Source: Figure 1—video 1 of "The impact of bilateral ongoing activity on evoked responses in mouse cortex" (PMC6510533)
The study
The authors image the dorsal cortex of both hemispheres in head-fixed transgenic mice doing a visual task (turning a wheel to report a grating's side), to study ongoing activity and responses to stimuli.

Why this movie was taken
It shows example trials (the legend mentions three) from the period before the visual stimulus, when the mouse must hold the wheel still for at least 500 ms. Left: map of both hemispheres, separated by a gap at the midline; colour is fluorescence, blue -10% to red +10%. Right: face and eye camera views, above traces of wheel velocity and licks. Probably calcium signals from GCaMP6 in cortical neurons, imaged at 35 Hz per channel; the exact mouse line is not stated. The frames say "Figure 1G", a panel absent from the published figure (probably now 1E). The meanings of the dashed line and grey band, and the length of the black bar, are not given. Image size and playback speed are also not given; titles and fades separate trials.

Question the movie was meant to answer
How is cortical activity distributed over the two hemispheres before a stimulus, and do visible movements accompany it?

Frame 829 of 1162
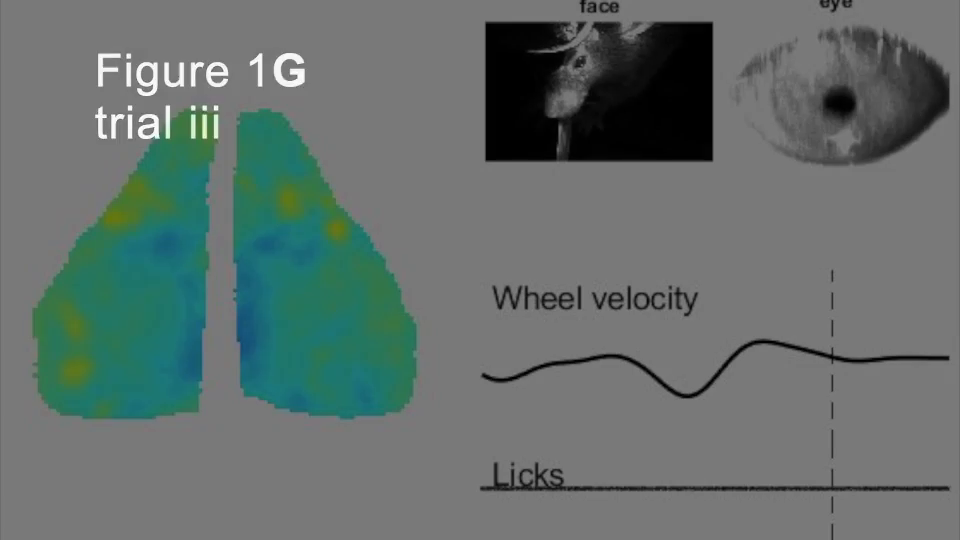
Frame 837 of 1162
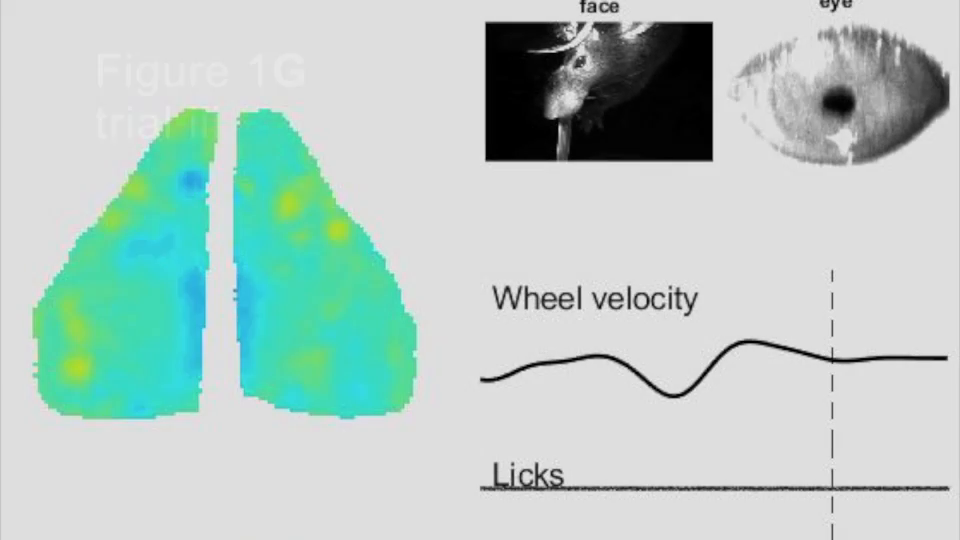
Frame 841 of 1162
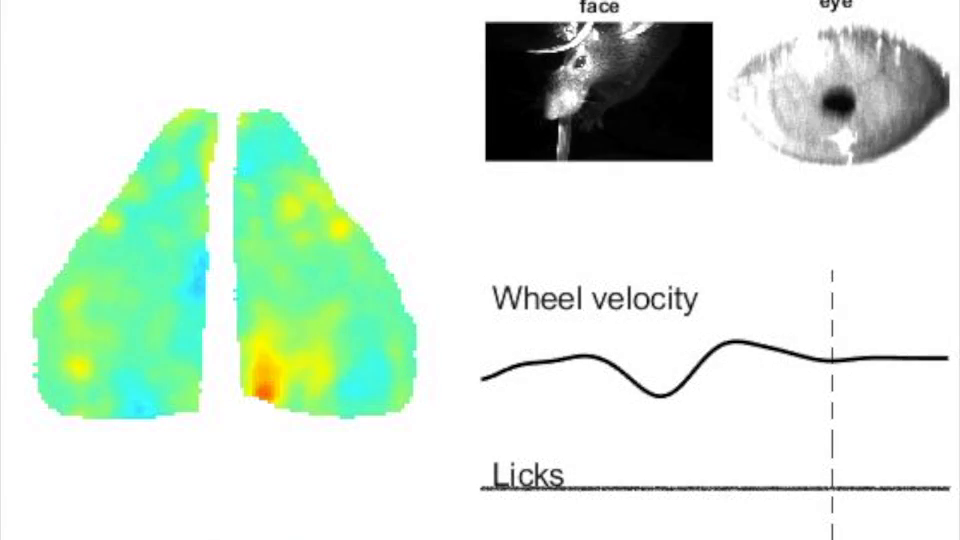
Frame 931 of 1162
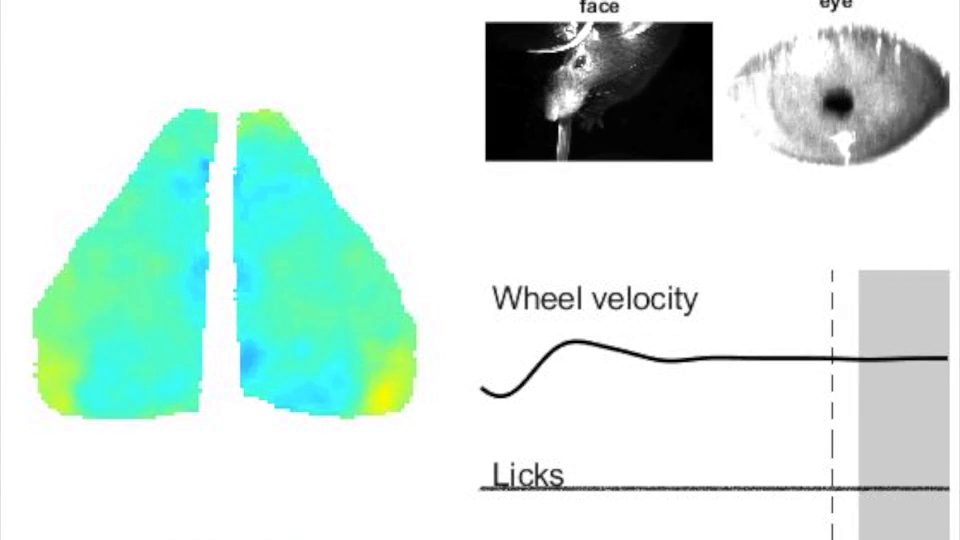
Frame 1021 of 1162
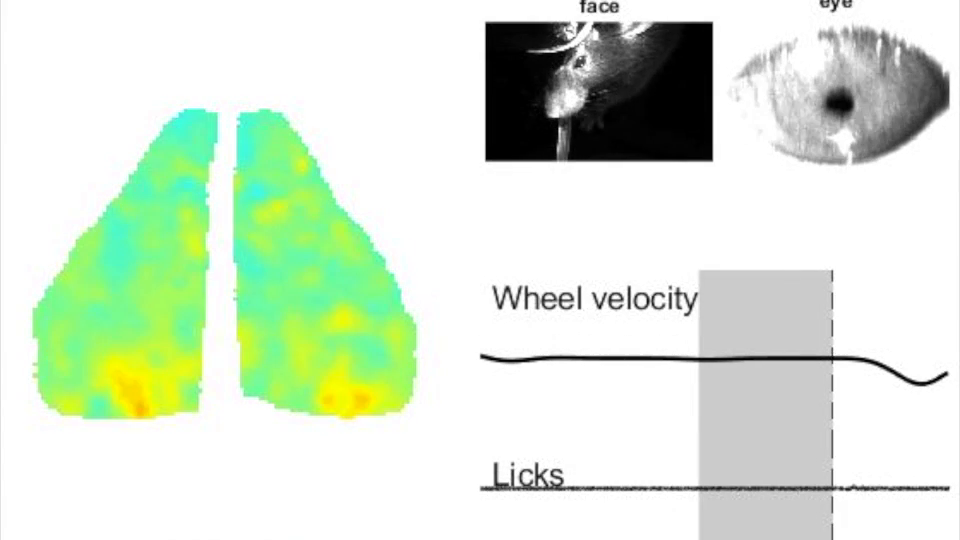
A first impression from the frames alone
Retrosplenial bouts may travel from back to front, with the trough following the same order. Seen: the first trial iii bout starts as a focus at the posterior end of one strip (841) and is elongated forward by 874. The strongest bout starts as compact posterior foci (956) and covers most of both strips by 976. At 997 the posterior ends, near the starting foci, are already below baseline while the midline farther forward is still mildly warm. In trial ii a strong retrosplenial bout (588) is followed by a medial frontal peak (608). A back-to-front order in both rise and fall suggests a travelling wave or a phase gradient along the cingulate-retrosplenial axis, not a patch switching on and off. Counter-evidence: frontal midline foci precede the bout at 670-690, so the route is not fixed. Graded amplitude alone could also look like expansion.

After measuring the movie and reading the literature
No fixed back-to-front wave along the midline
Of eight brief bursts of activity beside the midline of the mouse cortex, two clearly swept from front to back, one leaned back to front without passing a stricter test, and five could not be told from a patch brightening in place.

Two results go against the finding. When both hemispheres are averaged and compared with a standing patch plus contiguous quiet noise, 0 of 8 midline bouts show a back-to-front lag at p<0.05, and 2 of 8 show a significant lag the other way.

The finding claims that retrosplenial bouts spread from back to front and that the following trough keeps that order. I turned the colours back into fluorescence and followed strips beside the midline in both movies.

Its best example is visible. In trial iii at 955-985 the bout starts posteriorly on both sides; positions scaled to their own peak rise 36-39 ms later at the front, and the trough follows that order. A first null gave centroid p of about 0.02. The stricter one gave 0.055-0.088 for the centroid and 0.10-0.37 for the trough across three strip widths. It is a tendency, not an established wave.

The other examples fail. The first trial iii bout seems to grow forward, but a standing patch whose amplitude is graded gives the same delay. The trial ii bout has no lag within the strip, and the later frontal warmth is a separate patch.

Trial i, which the finding did not use, holds the clearest sweeps, and both run front to back. At 305 activity is frontal, at 333 posterior; the blue trough is frontal at 341 and posterior at 349. The lag is about -40 ms in the bout and -33 ms in the unclipped trough, p<0.001 at every strip width. The bout at 97-127 has about -19 ms, p 0.050 or less. The companion movie adds two bouts without measurable lag.

Movement does not explain direction simply. Small wheel deflections precede the 291 sweep and overlap the 955 bout, but the wheel is flat at 97-127. Cause and mechanism are untested. The trough adds little, because the published signal is a filtered derivative (inference).

The sample is eight bouts, with lags near one imaging sample, so small real lags may be missed. What can be said is that direction is not fixed in these bouts: two sweep front to back, one leans the other way, five look stationary. The source paper plots two of the events but none of the figures opened measures timing along the midline. Opposite wave directions, with retrosplenial cortex a common start, are described in sleeping mice, and both directions under anaesthesia. What is left is a small awake calcium example of a known kind.

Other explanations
(a) Fixed back-to-front wave or gradient: about 3%. For: visible order at 955. Against: 0 of 8 pass the stricter test, 2 of 8 are significantly opposite.
(b) All bouts are standing patches with graded amplitude: about 10%. For: 6 of 8 fit; a single fixed shape explains 0.94 of variance at 955. Against: both trial i bouts.
(c) Two or more areas active in succession (motor/cingulate, then retrosplenial), not a continuous front: about 35%, compatible with the best explanation. For: gap at rows 11-14 in trial ii, motor areas first at 297-305. Against: smooth lag over retrosplenial rows.
(d) Small movement sets timing or direction: cannot tell. Wheel trace at the dashed line, assumed to mark now: trial i deflects at about frames 205-281, just before 291; trial iii has a small deflection at about 931-979, overlapping the 955 bout; the wheel is flat throughout 97-127. So both opposite directions occur near small wheel changes and one sweep occurs without any. My earlier statement that the wheel was flat at 955 was wrong.
(e) Artefact (residual blood signal, brain motion, rendering): about 5%. Filtering acts alike at every pixel and cannot give opposite lags, but a rendered movie cannot rule out the rest.
Percentages for (b), (c) and (e) overlap with the best explanation and are not meant to sum to 100.

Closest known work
Nearest: PMC7096182 (opened). It states that two opposite wave directions, posterior-medial to anterior-lateral and the reverse, are reported in mouse slow-wave sleep, and that retrosplenial cortex is the most likely start of the former (citing Greenberg 2018, Mohajerani 2010 and 2013, which I did not open). Same: retrosplenial start, two directions. Differs: sleep or urethane, voltage or glutamate, mainly medial to lateral.
PMC5401891 (opened): anteroposterior motifs, one reaching retrosplenial cortex, and a posteroanterior motif that increases toward waking. Differs: voltage, anaesthesia to sedation.
PMC8055070 (opened): voltage waves mostly rostral to caudal, with reversals. Same: front-to-back more common. Differs: anaesthetised, whole cortex.
PMC10015011 (opened): awake mice have fewer hemisphere-scale and more local waves. Differs: voltage; no midline result in passages read.
PMC8385384 (opened): optic-flow method; no retrosplenial result in passages read.
Left as new: only two front-to-back midline sweeps in calcium signals of an awake, task-performing mouse, from one trial.

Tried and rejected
Fixed-threshold onset: a standing patch with graded amplitude gives +42 to +63 ms on posterior-focused bouts. First null drew noise sample by sample per hemisphere and ignored temporal correlation; replaced by a check, which weakened the 955 bout. Trough timing after weak bouts: minima often at the window edge. Frontal-retrosplenial cross-correlation: broad, peak mostly at lag 0 or within one sample.
Bouts left out of the 8 (cut by a trial edge, clipped and multi-peaked, brief and weak, or during wheel movement/after the stimulus), centroid left/right ms: i 165 +14/+14; i 217 -31/-32; i 359 -19/-21; iii 1051 +29/+13; Fig 3 video 337 +5/-3; 755 -14/-3; 841 -3/-8; 1029 +4/+45; 1081 -9/-29. These are also mixed in sign.
Failed runs: checks. Not run: whole-cortex optic flow, unfiltered data, faster voltage data (not available as a movie here).

